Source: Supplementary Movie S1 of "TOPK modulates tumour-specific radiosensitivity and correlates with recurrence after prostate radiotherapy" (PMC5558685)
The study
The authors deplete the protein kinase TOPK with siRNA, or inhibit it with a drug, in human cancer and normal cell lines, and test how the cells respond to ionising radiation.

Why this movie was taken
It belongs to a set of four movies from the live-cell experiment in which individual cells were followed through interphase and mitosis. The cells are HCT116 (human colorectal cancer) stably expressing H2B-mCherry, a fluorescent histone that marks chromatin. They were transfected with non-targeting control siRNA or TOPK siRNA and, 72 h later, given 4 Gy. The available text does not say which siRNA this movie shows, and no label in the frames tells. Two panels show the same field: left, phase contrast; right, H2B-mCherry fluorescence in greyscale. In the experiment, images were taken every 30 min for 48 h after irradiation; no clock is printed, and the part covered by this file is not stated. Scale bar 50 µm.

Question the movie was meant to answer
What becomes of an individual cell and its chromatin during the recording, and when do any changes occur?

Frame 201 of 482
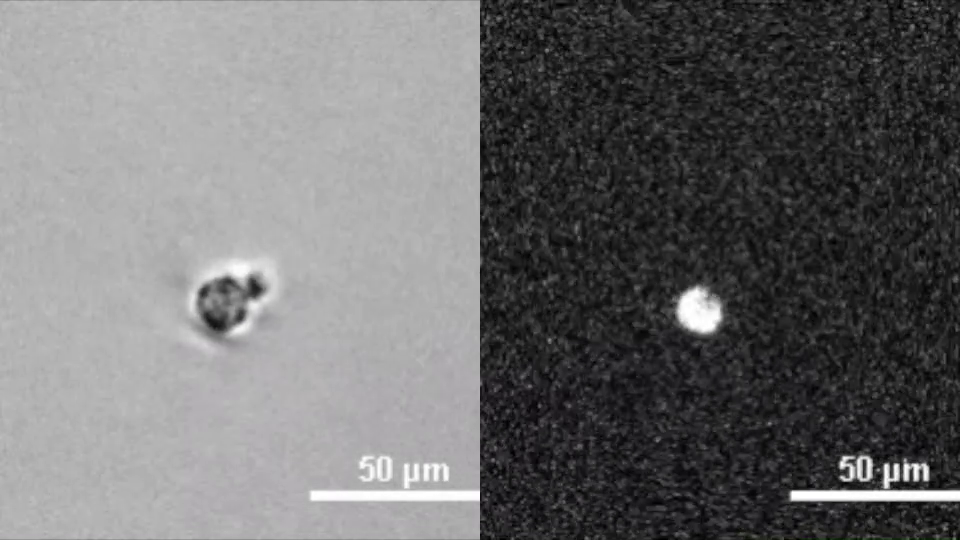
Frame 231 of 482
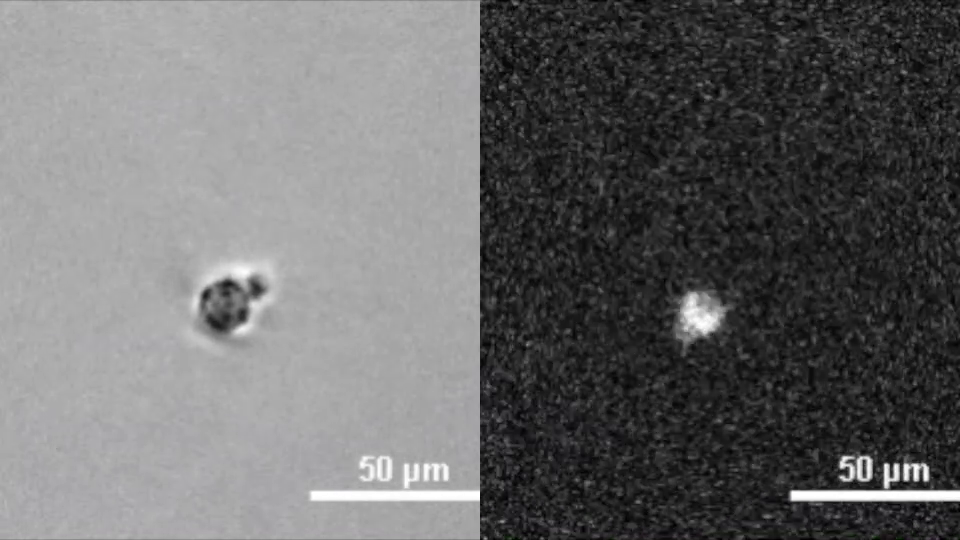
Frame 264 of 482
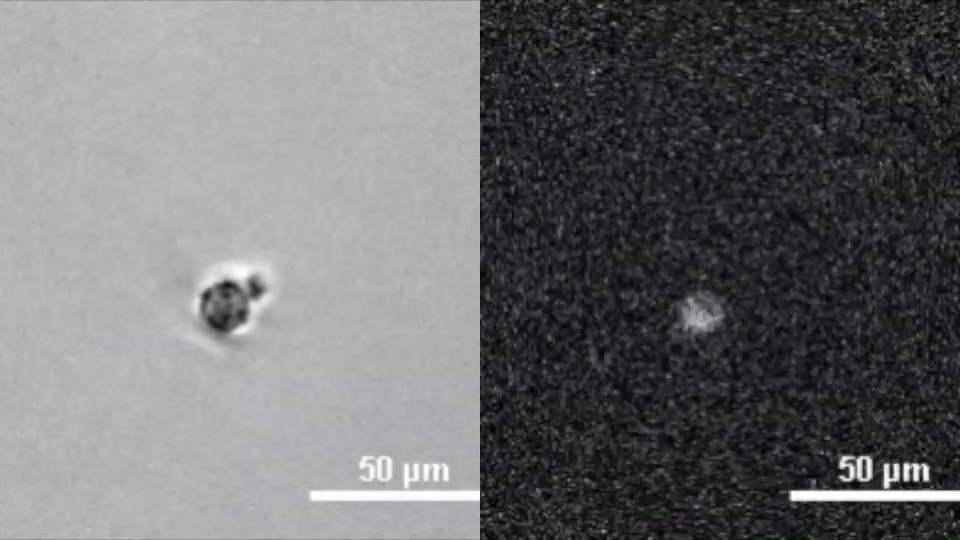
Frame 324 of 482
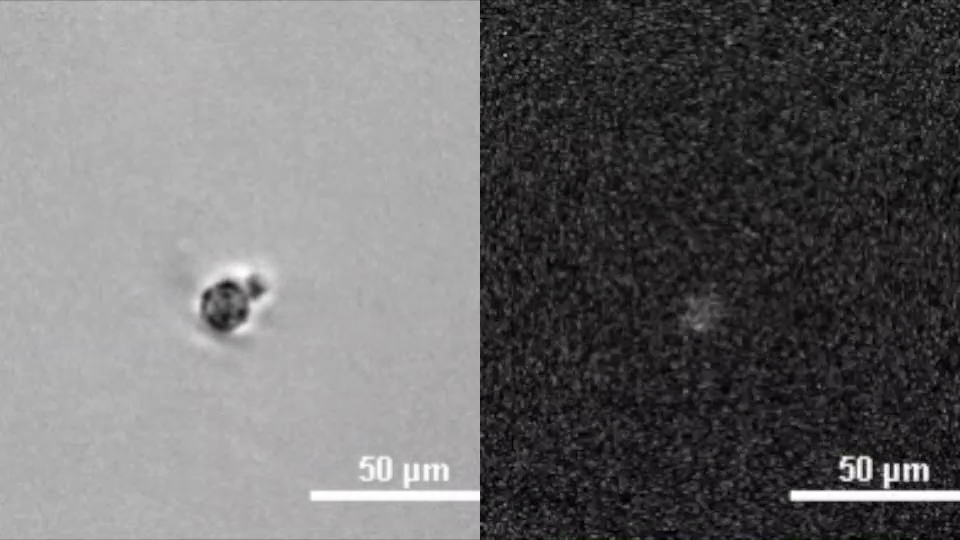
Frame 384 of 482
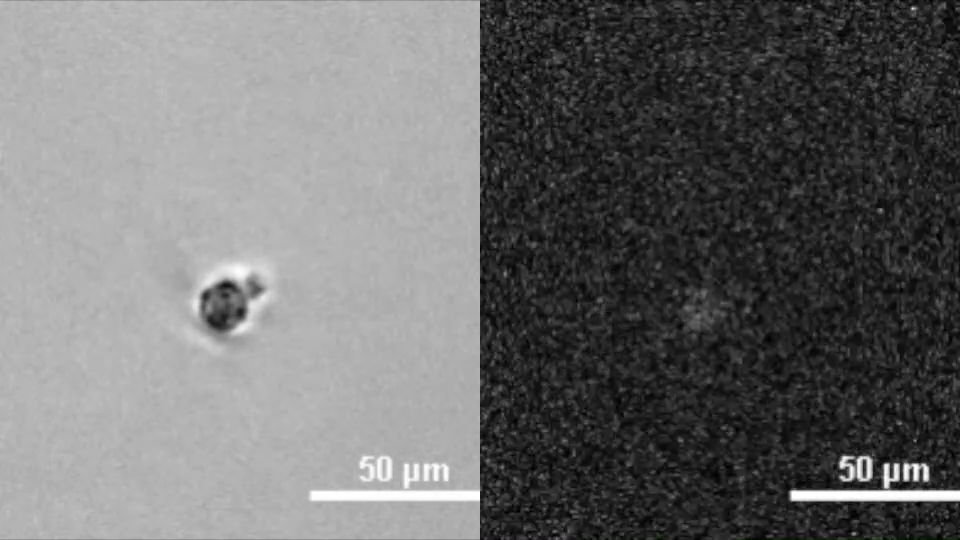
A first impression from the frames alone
The chromatin label vanishes in place while the corpse keeps its shape: fading without fragments. H2B-mCherry falls from near saturation at 201 to a smudge barely above background by about 324, fastest early and then more slowly, with no scattered dense bodies. The phase-dark granular body remains nearly unchanged. This resembles karyolysis-like loss of chromatin more than the bright condensed fragments typical of classical apoptosis. Inference: histone proteolysis or leakage after membrane failure, or mCherry failing in the corpse, possibly with bleaching. The notes report a dying cell in a companion movie that kept bright chromatin, which suggests more than one death route.

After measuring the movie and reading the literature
A dead cell's chromatin label fades over hours
In one irradiated cancer cell, the fluorescent histone begins to fade when the cell abruptly collapses and is mostly gone about ten hours later while the dead body keeps its shape, a fate the authors' own movie legend calls "nuclear degradation".

What caused this fade is untested: there is no DNA dye, membrane dye or inhibitor, and only one of the two corpses I could track shows it.

The fade itself is real. The file holds 193 distinct images, 48 hours at the legend's 15 minutes. For 19 hours the H2B-mCherry signal rises. The chromatin takes plate-like shapes, the cell blebs, and the chromatin becomes one bright ball with no anaphase seen. Between frames 194 and 196, about 19.5 hours, the dark round body turns into a low-contrast granular remnant, and the label starts to fall in that same interval. It is near half by 24 hours, about 14% at frame 324 and 9% after 44 hours, still above empty control areas.

Three details of the first reading need changing. Onset is frame 196, not 201. The loss is not simply fastest at first: after a drop it slows, then runs fastest from 23 to 26 hours, though saturation blurs the early part. And it is not wholly in place: label spreads to one side of the nucleus about 2-4 hours after collapse before fading. No bright fragments appear, and the corpse changes little in phase.

Bleaching is a poor explanation, since the nucleus brightened through 77 exposures and movie 2's corpse does not fade, assuming like exposures. The best reading is membrane failure followed by breakdown and outflow of chromatin, a karyolysis. The coincidence with collapse is seen; rupture and DNA loss are inferred. Destruction of the mCherry tag alone remains possible.

One result goes against a simple version. Movie 2's corpse held its label for about 13 hours, including some 4 hours after its own phase image broke up, when this cell had already lost about half. Its pixels are partly clipped and become less bright as it loosens, so a modest loss could be hidden. One corpse of each sort cannot show two death routes.

The authors already describe this movie as failure to pass metaphase "and subsequent nuclear degradation", and movie 2 as apoptosis; Figure 3 plots fates, not fluorescence. Dimming H2B-GFP nuclei are already scored as dead (PMC7502055), while H3-mCherry was retained just after necroptotic rupture (PMC6203740). What remains new is the timing in a single cell: sound, but ordinary.

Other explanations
1. Bleaching as main cause, about 3%. Against: rise over 77 exposures then abrupt fall; with the scale bar excluded, field totals go 557 to 789 in movie 3 and 833 to 887 in movie 4 over 48 h, with a late decline from a 964 peak in movie 4; movie 2's corpse does not fade. Cells grow and make new histone, so living totals are weak controls, and equal exposure is assumed.
2. mCherry cut or darkened with DNA and core histones still present, about 20%. For: only the tag is seen. Against, weakly: label appears outside the nucleus. A DNA dye would decide.
3. Focus loss or detachment, about 2%. Against: stable phase SD and position; the late fall in phase correlation to 0.79 comes after the fade.
4. Two death programmes: cannot tell with one corpse each. For: movie 2's corpse blebs, forms a crescent and keeps label after its phase change. Against: it is followed only about 4 h after that change before it meets a neighbour (frames 464-466), and stage, cell history and imaging settings may differ.

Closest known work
Nearest: PMC7502055 (opened, passages), HeLa H2B-GFP after etoposide: death scored as a shrinking brighter nucleus or a swelling nucleus with reduced signal. Same: dimming H2B as a death sign. Differs: no decay curve, apoptosis and necrosis not separated.
PMC6203740 (opened, passages): histone H3-mCherry stayed constant in the nucleus after SYTOX entry in necroptosis, with little H3 release. This agrees with movie 2 and goes against treating histone loss as an automatic result of rupture, though over a shorter time.
PMC4047901 (opened, passages): serum DNase I removes DNA from late apoptotic/secondary necrotic cells at similar volume. Against applying it here: heat-inactivated calf serum had no such effect and primary necrotic cells behaved differently.
PMC3846476 (opened, passages): DNase gamma in necrosis, mechanism lead only.
PMC11735404 (opened, passages): radiation-induced mitotic death, H2B reporters, no fade found in passages read.
Left as new: only the timing in one cell (onset at collapse, hours-long loss, one-sided spread).

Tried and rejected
Bleaching, focus drift, background or display drift (background only 40 to 38), repeated frames (removed). Single-exponential 'fastest early' decay, with the clipping caveat. My earlier statement of no spread or halo was too strong and is withdrawn. Field totals of a check included the scale bar and are replaced by a check. Searches found no exact H2B decay curve in mitotic death; absence from these searches is weak evidence.

